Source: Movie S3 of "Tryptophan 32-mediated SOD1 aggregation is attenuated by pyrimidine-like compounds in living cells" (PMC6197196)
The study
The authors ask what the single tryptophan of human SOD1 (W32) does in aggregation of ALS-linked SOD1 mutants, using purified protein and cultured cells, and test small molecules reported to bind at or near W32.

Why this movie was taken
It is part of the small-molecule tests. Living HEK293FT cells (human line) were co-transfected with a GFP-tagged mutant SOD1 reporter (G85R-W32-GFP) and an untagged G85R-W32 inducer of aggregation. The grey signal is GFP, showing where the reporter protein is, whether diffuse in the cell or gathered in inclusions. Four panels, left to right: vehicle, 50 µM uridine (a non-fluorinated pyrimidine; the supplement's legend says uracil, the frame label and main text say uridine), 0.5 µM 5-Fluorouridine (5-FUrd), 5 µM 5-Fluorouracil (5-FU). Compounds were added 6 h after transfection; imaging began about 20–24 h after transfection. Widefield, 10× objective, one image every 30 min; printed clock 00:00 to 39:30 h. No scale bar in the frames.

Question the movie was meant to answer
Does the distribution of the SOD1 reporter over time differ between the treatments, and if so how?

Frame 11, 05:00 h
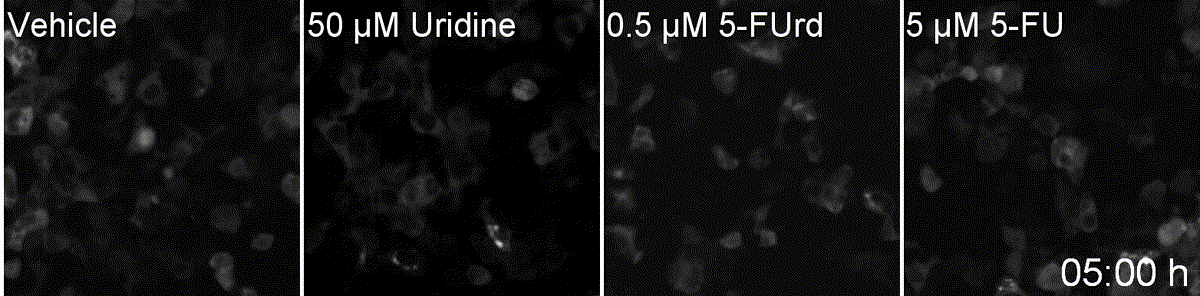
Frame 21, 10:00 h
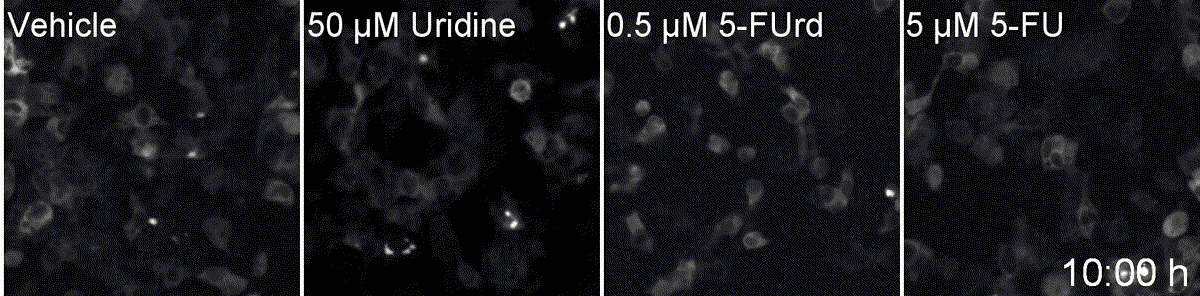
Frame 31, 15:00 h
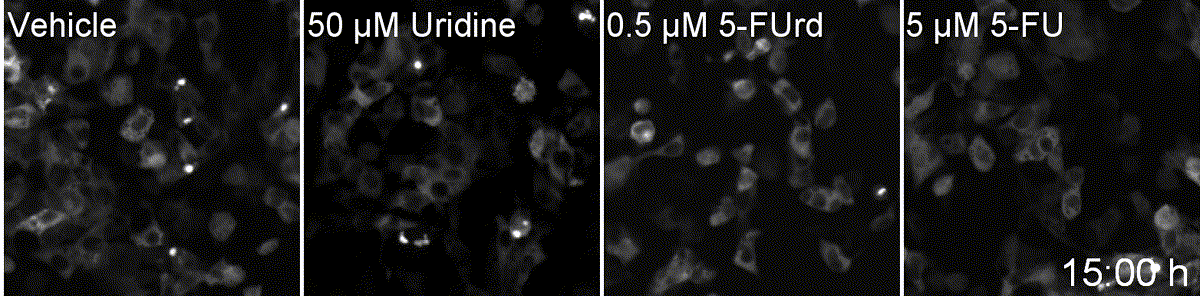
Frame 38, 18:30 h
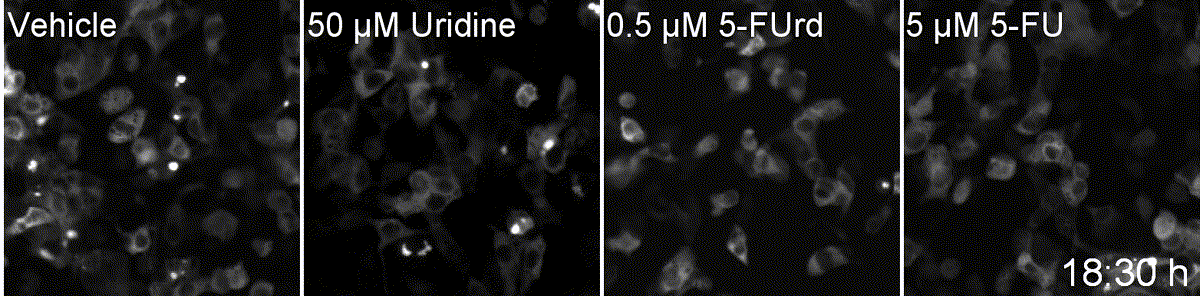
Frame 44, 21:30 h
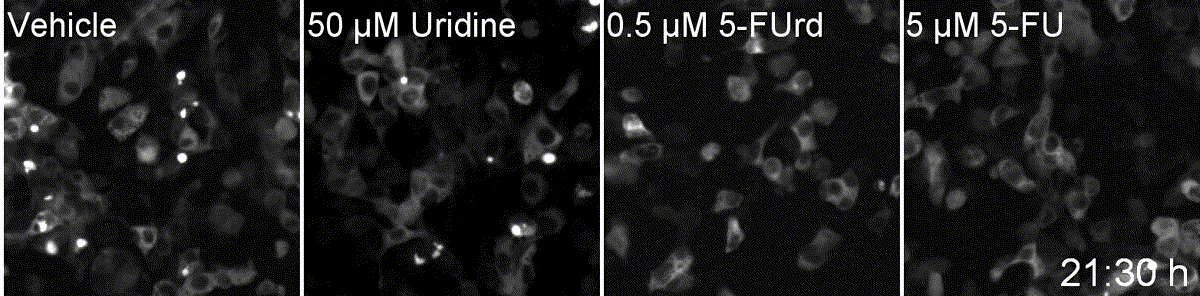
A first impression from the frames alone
Dim vehicle cells aggregate first; bright ones convert late or never. Seen: the early vehicle inclusions arise in cells with little diffuse GFP. The bright vacuolated cell at lower left converts only at about 20:00 h, and other bright cells near the centre stay diffuse to the end. Known: nucleation normally speeds up with protein concentration, so the order looks inverted. Inference: GFP brightness reports the tagged protein, not the untagged inducer. Bright cells may have a low inducer-to-reporter ratio, or the GFP-tagged copy may hinder assembly. Foci are also easier to notice in dim cells, and only a few cells are involved.

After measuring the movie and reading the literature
Early SOD1 clumps not especially in dim cells
The first protein clumps in the untreated field look as if they arise in dim cells mainly because every cell is still dim early on; ranked against neighbours at the same moment, 4 of the first 7 clumping cells were brighter than the middle cell, although a few bright cells did stay clump-free.

Two tests come first. The inducer is unlabelled, so the proposed cause, a low inducer-to-reporter ratio in bright cells, cannot be tested. Full tracking of every cell also failed: 24 of 46 vehicle tracks passed a return check.

The first reader saw dim vehicle cells form SOD1-GFP inclusions first and bright ones late or never. The individual sightings are largely right. The bright vacuolated cell at lower left converts at about 18-22 h, and two, probably three, bright cells show no inclusion of their own in the sampled crops. Early inclusions do arise at low absolute brightness. The 04:00 h example is weak: a moving body that never reaches inclusion contrast.

The order is where the claim fails. Cells are still accumulating reporter; median brightness rises from 30 at 04:00 h to 70 at 29:00 h, so whatever happens early happens in cells that look dim. Ranked among cells of the same frame, 9 of 13 hosts, and 4 of the first 7, lay above the median, and onset was unrelated to rank (rho 0.07). The absence of a trend held at four detection cut-offs (rho -0.07 to 0.08), whereas mean rank moved from 0.49 to 0.70. I therefore claim no ordering by brightness, not that bright cells lead.

Some results lean the other way. Two hosts were clearly dim (0.18 and 0.19). At the lowest cut-off the uridine field leans to dim-first (rho 0.40, p=0.13). In Movie S2 two of three newly converting cells are dim; the apparent p=0.039 there came from counting several foci per cell, and the brightest cell already held inclusions at the start. Movie S1, reporter alone, shows the ordinary direction: brighter cells convert more often (p=0.014; 0.12 in well-tracked cells). The S1-vehicle difference is not significant (p=0.33).

The best account is rising expression plus attention to examples, over real variability whose cause is untested. A tag that prevents assembly is disfavoured because the tagged mutant aggregates alone in S1.

The paper plots inclusion counts and bulk expression, not per-cell onset against brightness; its supplementary figure images could not be displayed. The nearest paper opened shows single-cell concentration thresholds for alpha-synuclein in yeast, and a cell-specific SOD1 threshold has been proposed. Nothing established here is new. Thirteen events in one dithered field cannot exclude a modest effect either way.

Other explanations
1) Low inducer-to-reporter ratio in bright cells (first reader), about 10% as a real contributor. Untestable here: inducer unlabelled. For: W32 inducer gives many more inclusions than empty vector (Fig 4B); two dim S2 cells convert while a brighter spindle-shaped neighbour stays diffuse. Against: the inverted order it was meant to explain is not seen in vehicle or robustly in uridine.
2) GFP tag hinders assembly, about 3%, untested. For: the tag alters SOD1 stability and tertiary structure (PMC2833207). Against: G85R-W32-GFP alone aggregates in S1, 27 of 40 cohort cells, more often the brighter ones.
3) Ordinary concentration dependence (brighter sooner), about 25% as a weak effect hidden by noise; it can coexist with the best explanation. For: S1 cohort p=0.014, vehicle cohort p=0.035. Against: well-tracked subsets p=0.12 and p=0.59; vehicle rank falls to 0.49 at the lowest cut-off.
4) Foci in bright or rounded cells hidden by glow or focus, about 10%: plausible for cell C. Raising the cut-off moves mean rank from 0.49 to 0.70, so detection does affect apparent host brightness.

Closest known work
Nearest: PMC6484782 (opened at keywords), alpha-synuclein in yeast, single-cell fluorescence at inclusion onset, strictly concentration dependent. Same question; different protein and cell, no separate inducer. PMC8597841 (opened): SOD1-A4V in NSC-34 followed cell by cell; proposes a cell-specific misfolded-SOD1 threshold; no ranking of onset by brightness in the passages read. PMC5587256 (opened): G85R-GFP reporter in HEK293FT; normalises inclusion area to total GFP. PMC2833207 (opened), PMC3877123 (opened): tag effects on SOD1. PMC6991973 (opened): W32 variants. PMC6197196: source. No paper found showing dim-first SOD1 aggregation. Nothing established is left as new; only the untested possibility below.

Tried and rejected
Automated host measure for event 1 (rank 0.00) had drifted; hand-placed 0.65. S2 'dim-first' p=0.039 rejected as evidence: 8 onsets are 3 cells plus one artefact. Low-rank S1 onsets are mostly foci at cell edges or drifted boxes, so S1 mean 0.56 is probably too low. Uridine 'brighter than average' p=0.042 not robust: 0.50-0.56 with the core-based rank. Unrestricted cohorts count some neighbours' inclusions as conversions (cell E). S1 v S3 difference not significant. No duplicated frames; frame-to-frame difference 22-25. Saturation in the sampled vehicle area absent at f17, 26 px at f25; measured hosts were below saturation.

